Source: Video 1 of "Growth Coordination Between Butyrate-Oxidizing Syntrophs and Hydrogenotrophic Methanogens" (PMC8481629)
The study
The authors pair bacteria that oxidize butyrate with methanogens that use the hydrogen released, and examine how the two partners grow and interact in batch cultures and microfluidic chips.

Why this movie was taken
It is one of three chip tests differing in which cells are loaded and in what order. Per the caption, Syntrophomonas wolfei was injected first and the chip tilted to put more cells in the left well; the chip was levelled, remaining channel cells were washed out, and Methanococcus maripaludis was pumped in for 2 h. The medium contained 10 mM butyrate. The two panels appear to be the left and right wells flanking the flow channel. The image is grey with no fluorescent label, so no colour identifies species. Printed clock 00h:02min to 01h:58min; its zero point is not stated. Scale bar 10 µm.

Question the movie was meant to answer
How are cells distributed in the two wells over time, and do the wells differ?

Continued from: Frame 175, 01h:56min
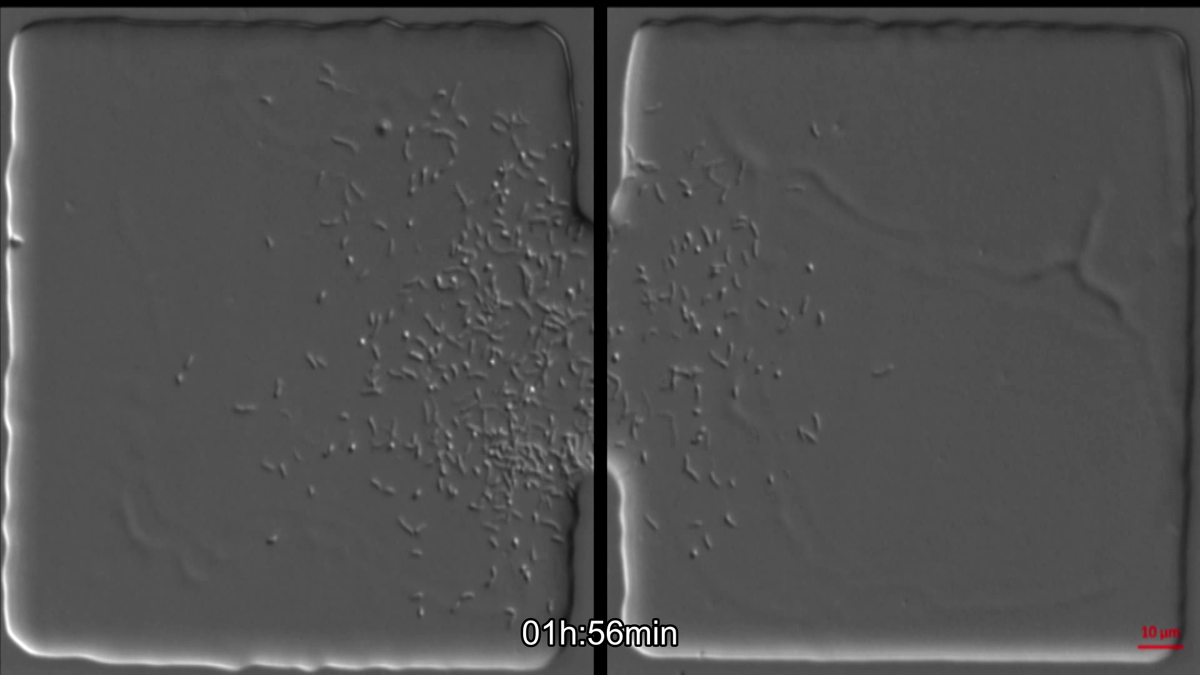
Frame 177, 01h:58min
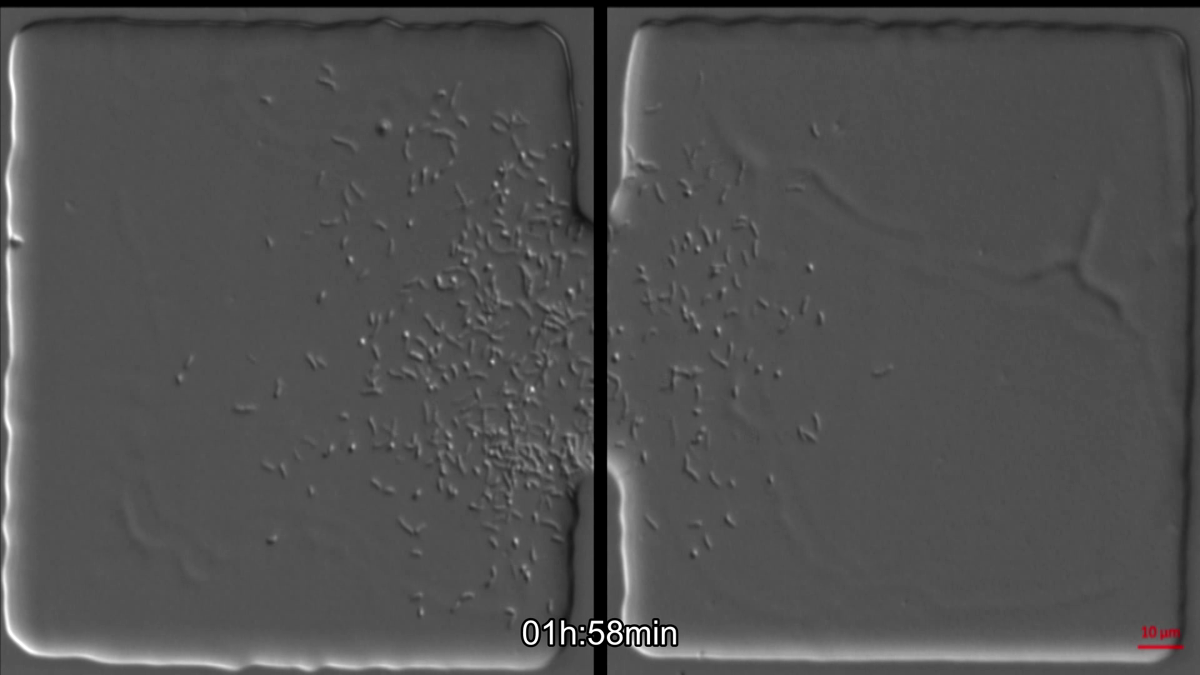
The attached populations hold steady over these last two minutes. The left crowd, the pair some 90 µm in and the deep rod on the right all keep their places, and any new faint specks are too weak to count as arrivals. That is expected, since lasting recruitment has averaged only one or two cells per minute across both wells and *S. wolfei* divides far too slowly to add cells on this scale.

At the end of the record the left well holds about three times more cells, as tilted loading should produce, but both wells share one pattern: dense at the mouth, sparse inward. Over the last hour few long-settled cells left, whereas brief stops by newcomers were nearly as common as lasting ones. Cell supply from the channel and a slow, uncertain step to firm adhesion therefore probably set the distribution more than growth does. On the left, many cells lie within micrometres of neighbours, close enough for efficient hydrogen transfer if both species are present. Without a species label or a methane measurement, that partnership remains unproven here.

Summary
*Syntrophomonas wolfei* can gain energy from butyrate only while a partner such as *Methanococcus maripaludis* removes its hydrogen or formate, so where cells settle sets how far those products must diffuse. From 00h:02min to 00h:44min, most visible cells stayed fixed, probably by adhesion, with about 60 on the left, few on the right and only a few gains and losses. Many more cells then appeared abruptly, on the right at 00h:46min and on the left by 00h:58min. In each case the well's walls also jumped, by about 2 µm and 0.6 µm, and the left image had stood still for several minutes. These are probably breaks in the record, with cells settling in unrecorded time; refocusing may contribute, and division is far too slow (57 h per generation in this coculture, PMC6093938). From 00h:58min to 01h:56min, cells joined both wells singly. About 65 stayed on the left and 40 on the right, while about 40 more in each well stopped only for minutes. Few residents left. Supply from the channel and gradual firming of adhesion explain this better than growth. Methanogen arrival, butyrate use and methane production were not shown.

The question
The movie answers this partly. In both wells, cells are densest at the mouth and thin inward, leaving most of the floor empty. The left well holds about three times more resolved cells and its crowd extends further in, as tilted loading predicts; 00h:58min, 01h:42min and 01h:58min show this best. Over that hour the left rose from about 200 to 295 cells and the right from about 60 to 100, so the right's deficit narrowed slightly. Crowded cells merge, so the left count is a minimum. The two wells cannot be compared between 00h:46min and 00h:58min, because their records restart at different clock times. The movie cannot show how each species is distributed, and it ends long before the 20 h in the caption.

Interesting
1. New cells on the left settle closer to residents than chance predicts (median 4.4 µm, against about 5.5 µm for random placement nearby); on the right the difference is not clear. By 01h:58min the left well has a ring-like arrangement about 10 µm across and a pair 90 µm in. This could mean cell-to-cell adhesion, perhaps between partners; *M. maripaludis* is known to bind surfaces and other cells through archaella (PMC4187195). Confidence is low to moderate, since local flow could also cluster landings. Label each species by FISH.

2. The left crowd is denser near the lower corner of the mouth than the upper, from 00h:02min to the end. Local flow could deposit cells there. I am fairly sure of the pattern but unsure of the cause. Reverse the flow and track beads.

3. Brief stops are nearly as common as lasting attachment. The caption credits movement to *M. maripaludis*, but many visitors are rods, and in the companion movie of *S. wolfei* alone, cells also join both wells, travel deeper and sometimes leave. Mobile or drifting bacteria are therefore a strong alternative. Image every second and use F420 autofluorescence, which marks methanogens.

